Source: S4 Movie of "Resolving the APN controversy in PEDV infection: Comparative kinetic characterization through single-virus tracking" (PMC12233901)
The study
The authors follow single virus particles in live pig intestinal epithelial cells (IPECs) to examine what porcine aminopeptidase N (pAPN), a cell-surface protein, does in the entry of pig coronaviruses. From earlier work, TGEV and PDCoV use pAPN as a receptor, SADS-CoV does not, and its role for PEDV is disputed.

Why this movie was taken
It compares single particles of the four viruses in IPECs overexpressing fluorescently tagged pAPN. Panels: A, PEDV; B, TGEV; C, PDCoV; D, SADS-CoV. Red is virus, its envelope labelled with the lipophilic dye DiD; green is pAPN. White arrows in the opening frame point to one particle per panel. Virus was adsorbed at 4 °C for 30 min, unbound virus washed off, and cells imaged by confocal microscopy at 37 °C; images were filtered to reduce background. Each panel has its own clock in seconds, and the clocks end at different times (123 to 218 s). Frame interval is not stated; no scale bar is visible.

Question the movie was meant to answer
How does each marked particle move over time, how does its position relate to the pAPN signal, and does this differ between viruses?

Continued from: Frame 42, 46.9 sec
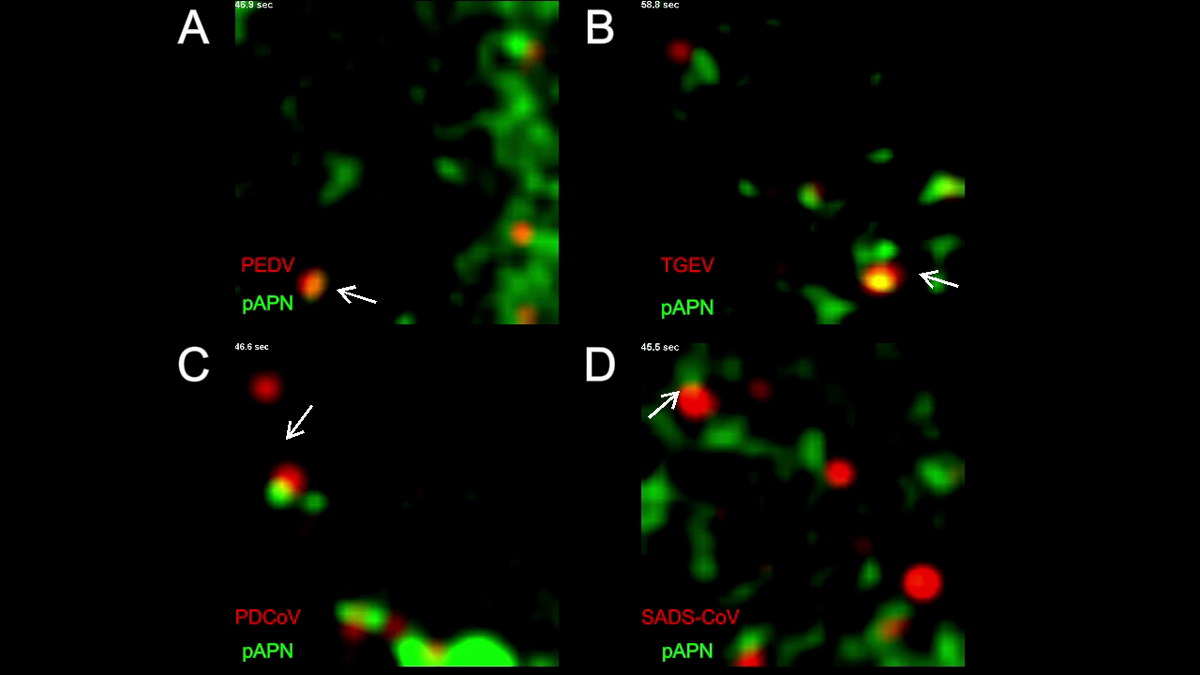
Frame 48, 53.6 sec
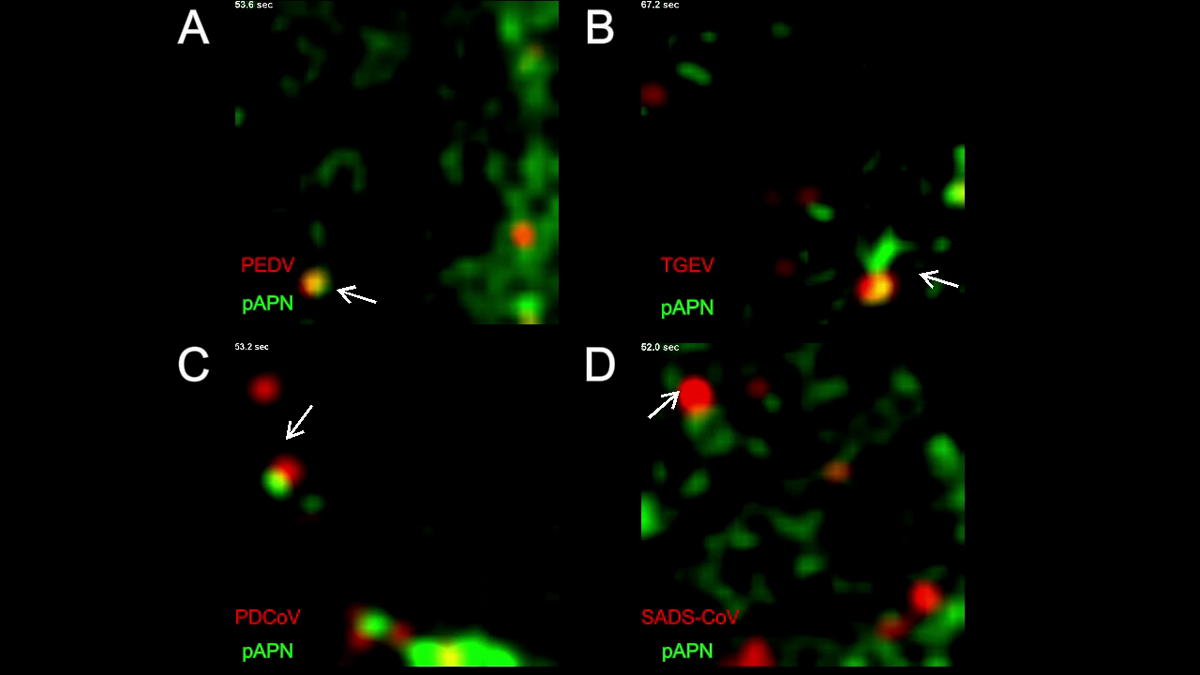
SADS-CoV again trades one pAPN contact for another: the patch on the marked particle's far side is gone, and the next touches the opposite flank, shrinking as the network fragments while the virus barely moves. Two steps of contact are too few to suggest a complex. A nearly stationary SADS-CoV particle gains pAPN as strands reorganise around it, then dims while retaining some, so membrane flux past a fixed virus may create overlap.

TGEV's marked particle pauses, then steps farther as pAPN shrinks and re-extends as a branching strand ending on the virus; strong overlap persists. The TGEV particle that had gained overlap now lies beside pAPN, weakening receptor capture there, and another moves away from its pAPN patch, so receptor users need not stay pAPN-associated.

PDCoV and its pAPN edge together away from the pAPN-rich region. The small spot stays behind and dims, favouring mere neighbours.

PEDV hardly moves; its pAPN shifts within the outline and strengthens, marking continued association, though fluctuation could explain the rise.

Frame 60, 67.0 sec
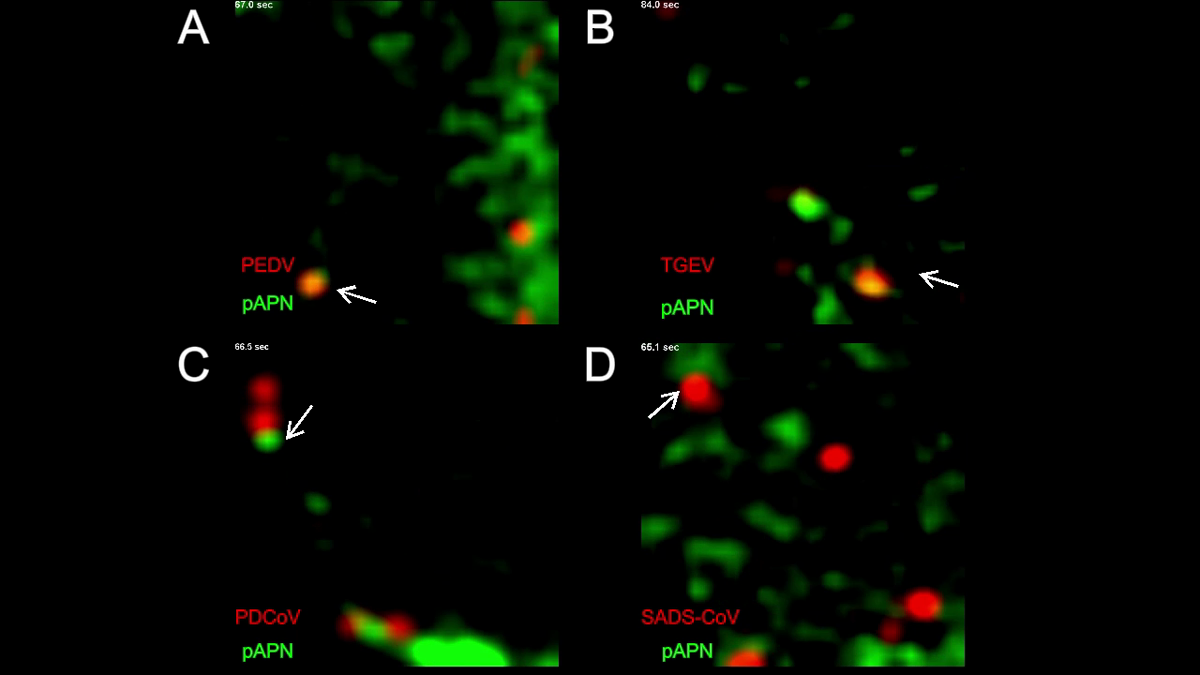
PDCoV now makes its longest joint run since tracking began. The marked particle and its pAPN spot travel away from the pAPN-rich region in one large step and several small ones, stopping against the stationary neighbour, which carries no visible pAPN. The spot shifts to the trailing side without separating, and the small pAPN spot stays behind, confirming mere neighbours. A shared carrier or mobile patch remains the best reading; this run revives the possibility of motor-driven transport, but one large step cannot establish it.

TGEV's marked particle barely moves while its pAPN switches flanks, swells into a large patch, then contracts into the virus outline, so association again outlasts remodelling. A fainter TGEV particle gains strong pAPN as the adjacent patch enlarges.

PEDV stays put; its overlap rises, then falls, without being lost.

SADS-CoV's marked particle kept pAPN on the same side longer than before, but loses it as a patch appears opposite. Another sheds its pAPN and brightens, so its earlier dimming was probably focal.

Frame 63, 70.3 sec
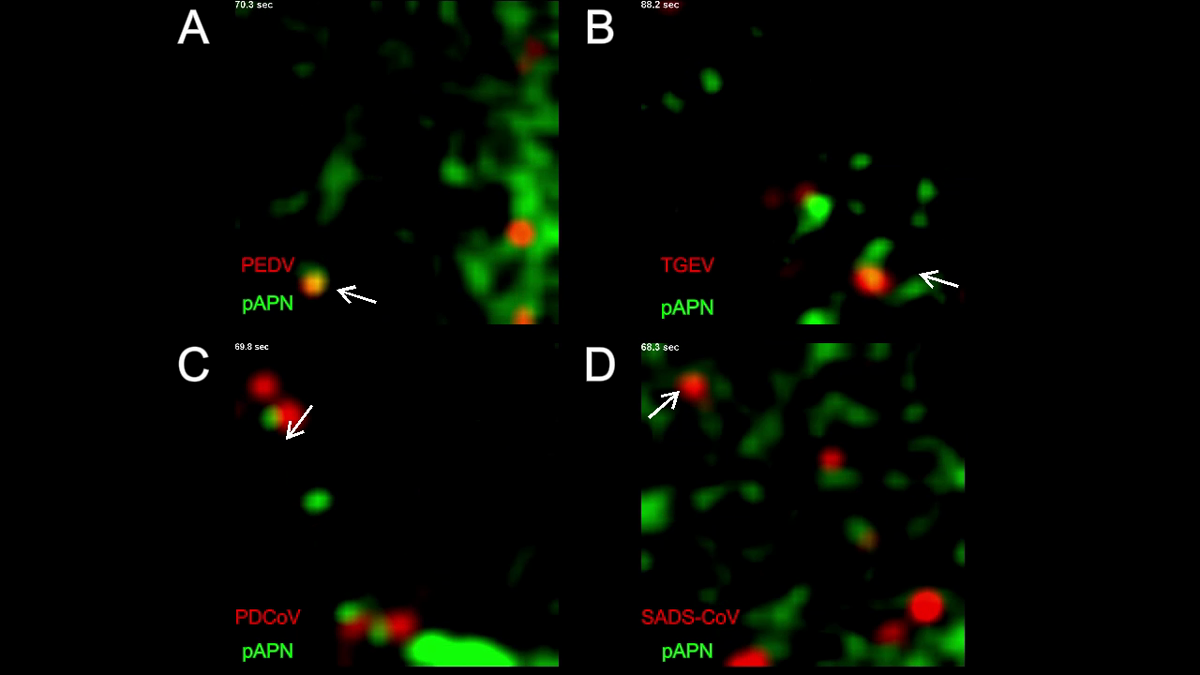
PDCoV and its pAPN turn together instead of separating. The marked particle swings round the stationary neighbour that had stopped its run, and its pAPN spot moves from the trailing side to the flank facing that neighbour, still overlapping. This favours a flexible tether or rotating carrier, and the run did not continue, so motor-driven transport gains no support. The small pAPN spot left behind brightens in place, so its earlier dimming was probably fluctuation or focus.

TGEV's marked particle stays put with pAPN through its centre, while its compact cluster becomes a strand leaving one side and a second strand touches the other. The fainter TGEV particle that had gained strong pAPN now only edges it, weakening capture there.

PEDV also holds still; its pAPN strengthens slightly but spills past one edge.

SADS-CoV's marked particle loses its large patch as the network breaks up, keeping only faint contact. A stationary, pAPN-free particle gains edge contact, and a faint one appears overlapping pAPN, possibly entering focus.

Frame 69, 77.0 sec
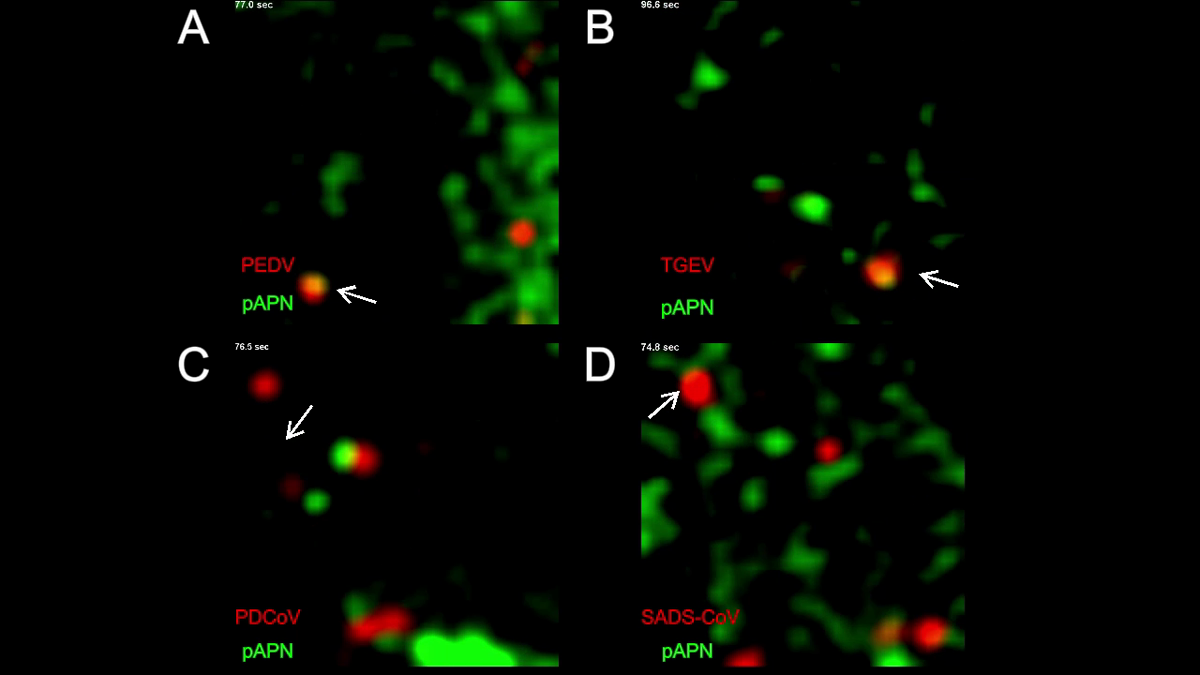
PDCoV and its pAPN leave the stationary neighbour together in two large, consecutive steps, first toward the pAPN-rich region and then more sideways. The pAPN spot stays on the trailing flank, brightening and overlapping more by the end. The earlier contact was therefore not a lasting stop. Persistence over two steps makes motor-driven transport more plausible again, but the bend and previous reversals still allow diffusion.

TGEV's marked particle takes a clear step with its pAPN, which first concentrates on one flank and then lies within the viral outline as the attached strands disappear. The fainter TGEV particle vanishes from its strong pAPN patch, which remains; dissociation and focus loss cannot be separated.

PEDV holds still with pAPN persisting inside its outline.

SADS-CoV's marked particle brightens in place, perhaps through focus, while a patch overlaps one edge and then shrinks. Its large neighbour briefly gains pAPN, then moves on with little overlap; the adjacent smaller particle keeps its new overlap, so transience is not universal.

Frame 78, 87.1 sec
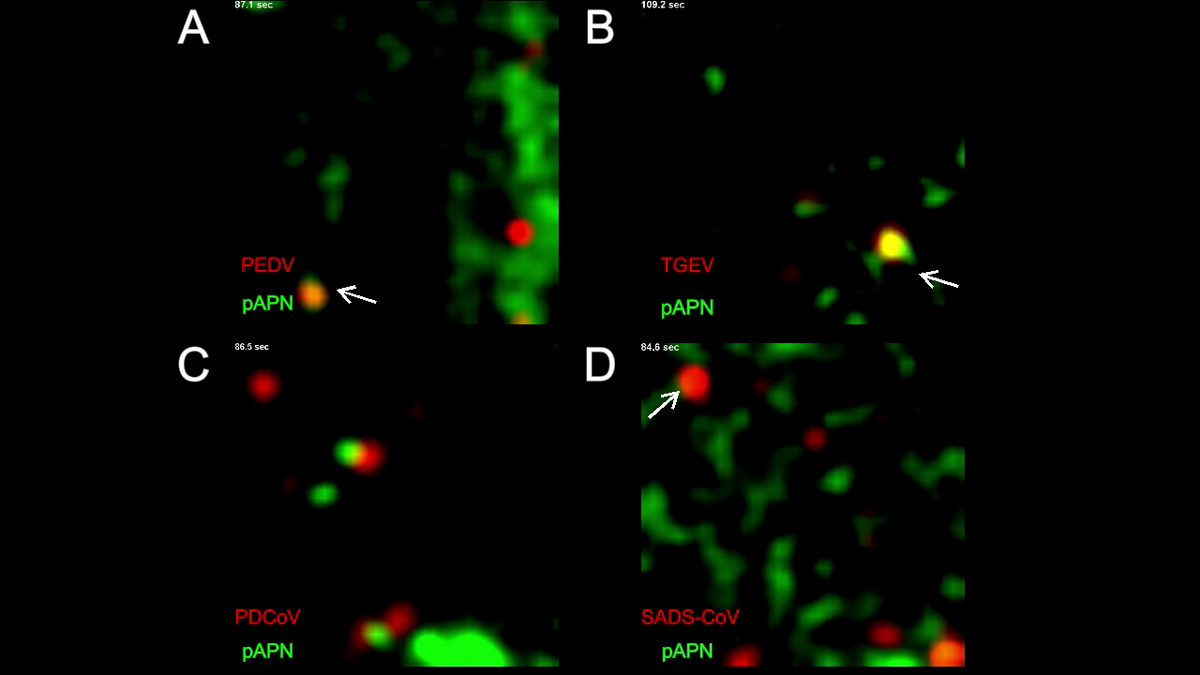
TGEV's marked particle now sits in the strongest pAPN overlap seen for it recently. Its pAPN rises sharply in one step, briefly spilling past one flank, then stays concentrated within the virus as the particle steps farther with it. Other pAPN spots in the panel do not brighten together, so recruitment or clustering of receptor at the particle is plausible, although local movement into focus could also contribute.

PDCoV's two-step run does not continue: the pair jitters back and forth with pAPN on the same flank, favouring confined movement over directed transport. PEDV barely shifts as pAPN moves from one side to most of its outline, while its neighbour loses nearly all overlap despite the dense pAPN beside it.

SADS-CoV's smaller particle loses the overlap I had cited against universal transience. The large neighbour, however, keeps pAPN overlap through two time points and a step, so joint movement alone is not proof of receptor use. The marked particle goes pAPN-free, then regains weak overlap in place.

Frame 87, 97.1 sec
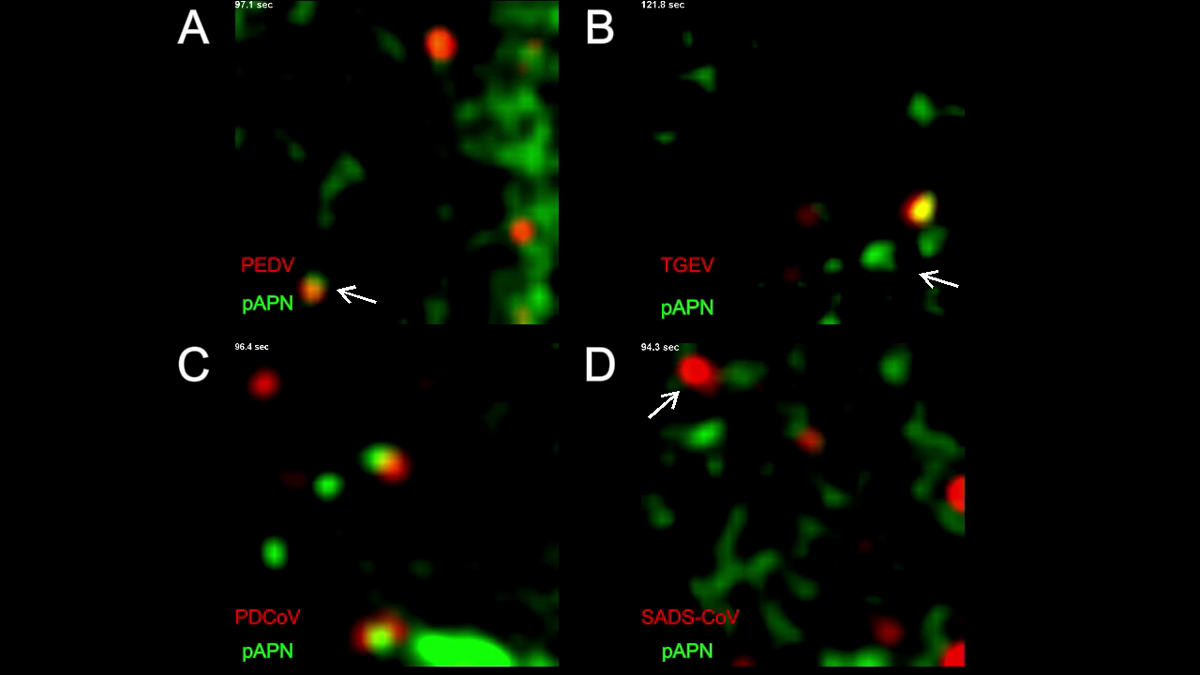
PEDV's marked particle shows how far pAPN overlap can swing without movement: its signal weakens, surges through the viral outline, then falls within 10 s while the virus stays put. pAPN is probably flickering in a shared membrane patch or through focus. Another PEDV particle enters the field and moves quickly with moderate overlap, so limited mobility is not general.

TGEV steps onward with pAPN, but the signal dips and recovers before ending on one flank. The earlier surge was thus probably fluctuation, weakening my recruitment suggestion, while association itself persists.

PDCoV and its pAPN step together farther from the stationary neighbour, then ease back, again fitting confined movement. A virus-free pAPN spot appears and moves too, so pAPN-bearing structures can be mobile without visible virus.

SADS-CoV's marked particle gains broad overlap in place, then loses it as pAPN lies beside it. Its large neighbour finally sheds its longer-lived overlap, making that contact extended but reversible; a newly arrived bright particle shows little pAPN.

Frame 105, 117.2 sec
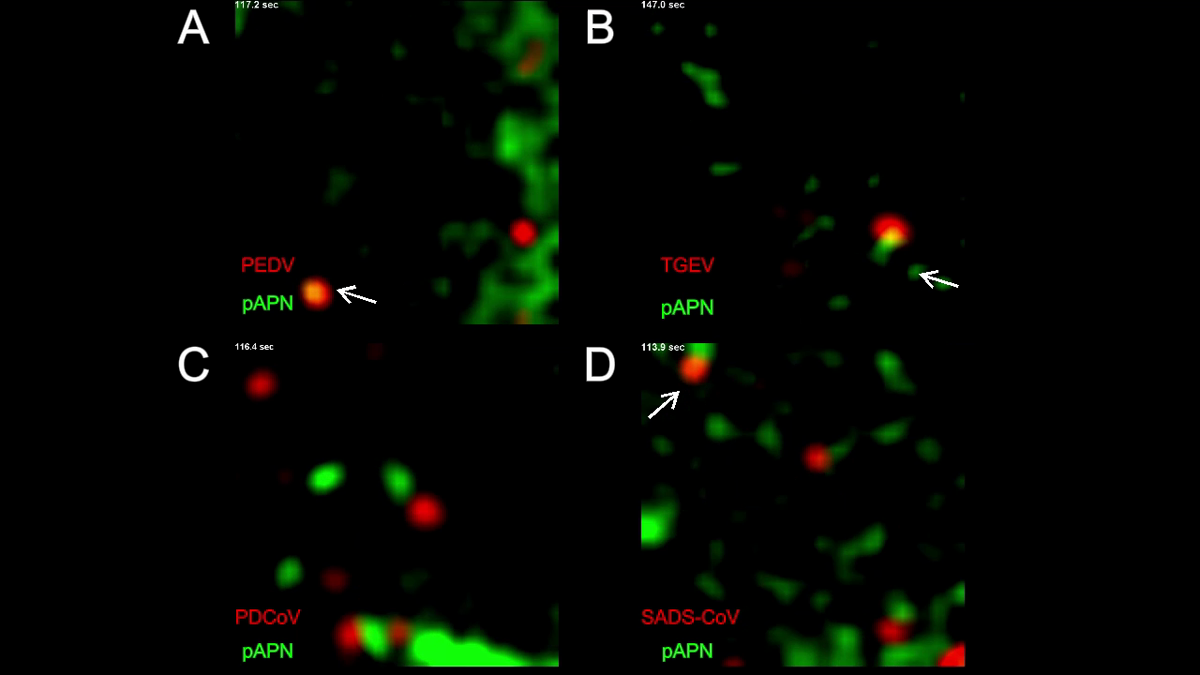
PDCoV now begins to part from its pAPN. The marked particle drifts over several small steps toward the pAPN-rich region with its spot trailing and still attached until 113.0 s, although the overlap varies. In the last step only the virus moves: the spot elongates and stays, their separation roughly doubles and overlap is gone, leaving bare contact. A stretched membrane link that is giving way would explain this, as would simple detachment; either weakens the single compact carrier reading. Steady drift also makes purely confined motion less complete an explanation.

TGEV's strong overlap peaks early, then contracts to one flank and nearly fades before returning there as the particle steps sideways and slows. Association again survives fluctuation.

PEDV's marked particle stays put as its pAPN fades, surges and falls again. The mobile PEDV particle brightens in pAPN at the same surge, so focus may contribute; it had lingered before leaving the field, making its mobility intermittent.

SADS-CoV's marked particle stays largely pAPN-free until a bright patch overlaps it at the end, while the smaller particle makes intermittent edge contact: still consistent with chance encounters.

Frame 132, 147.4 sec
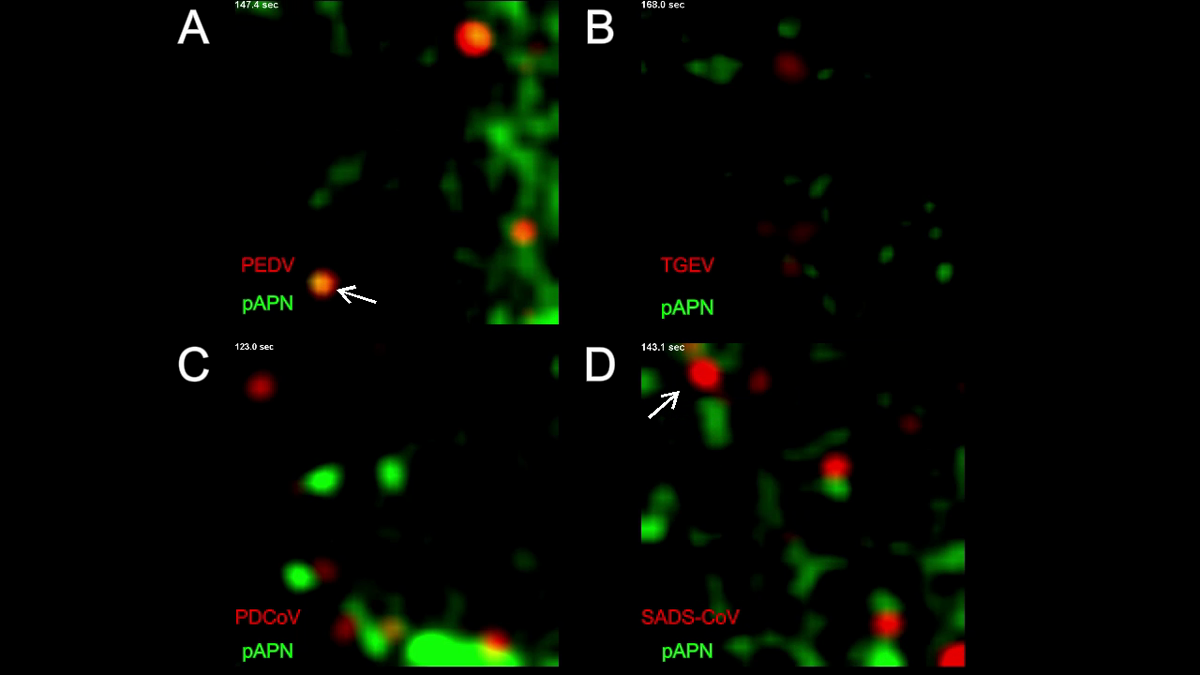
Both confirmed receptor users now part from pAPN. PDCoV's loosening proves to be separation: the marked particle leaves its pAPN spot, which stays behind, and reaches the edge of the pAPN-rich region in two large steps within 7 s. It overlaps pAPN again there, so it has changed partners, probably through an unstable tether or sorting between membrane compartments. My single shared carrier idea no longer holds.

TGEV's marked particle still carries pAPN at first, then speeds up along a nearly straight path, with only an edge contact that soon disappears. pAPN falls while DiD is still bright, so defocus alone cannot explain the loss; post-entry sorting away from the receptor is plausible. The later dimming could be focus or dye dilution by fusion. Both panels' clocks stop here (123.0 and 168.0 s), so their stillness afterwards is not biological.

PEDV's marked particle barely shifts and keeps pAPN through another surge and fall, while a bright, pAPN-positive PEDV particle enters. SADS-CoV's marked particle promptly loses its patch, and later contacts stay marginal.

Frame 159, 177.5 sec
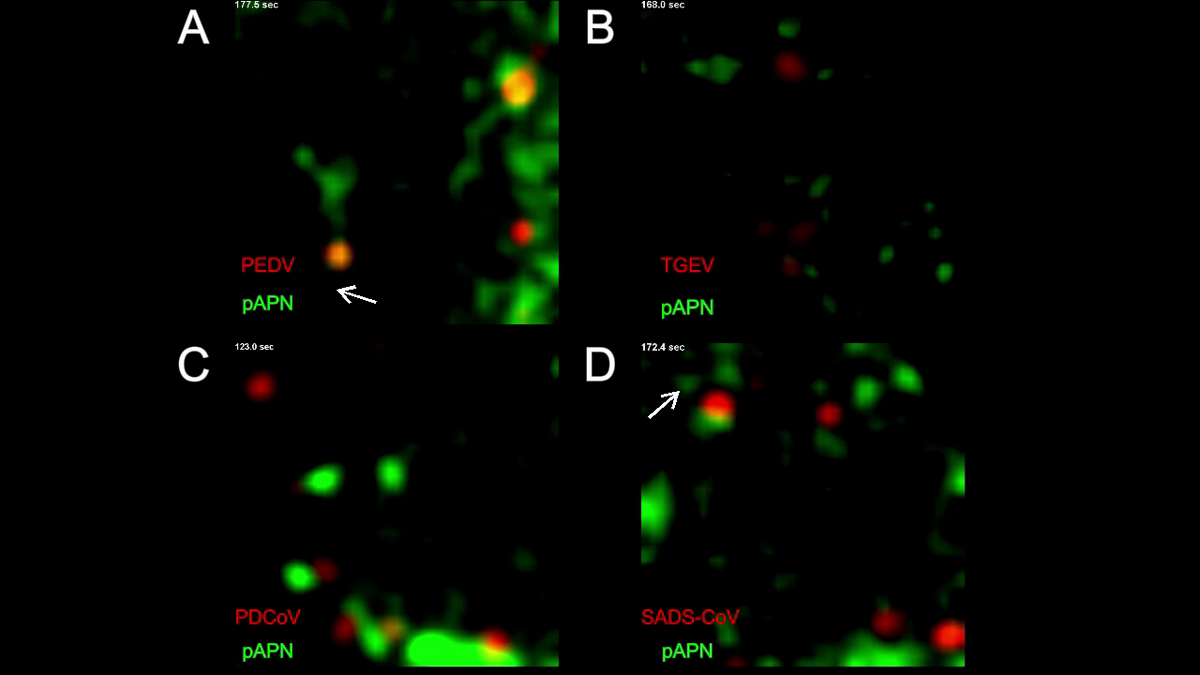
PEDV's marked particle now travels with pAPN. After its long near-stationary spell it creeps in several small steps, mostly in one direction, toward a pAPN patch that ends with a strand reaching it. pAPN persists inside the viral outline throughout, though its strength varies. The bright PEDV particle first backs to the field edge, then moves quickly into the pAPN-rich region and slows there, still overlapping pAPN. The two particles' overlap peaks do not always coincide, so a shared focus shift cannot explain all the fluctuation. Co-movement supports a common membrane patch or carrier, not proof of PEDV binding to pAPN. The third PEDV particle holds still and loses most overlap despite the surrounding pAPN.

SADS-CoV's marked particle also drifts steadily, but goes from pAPN-free to edge contacts with changing patches, ending with broad overlap on its leading flank. Another moves the opposite way, leaving its pAPN behind, which excludes stage drift. Mobility without a lasting pAPN partner fits pAPN-independent traffic; only that last overlap remains to be tested.

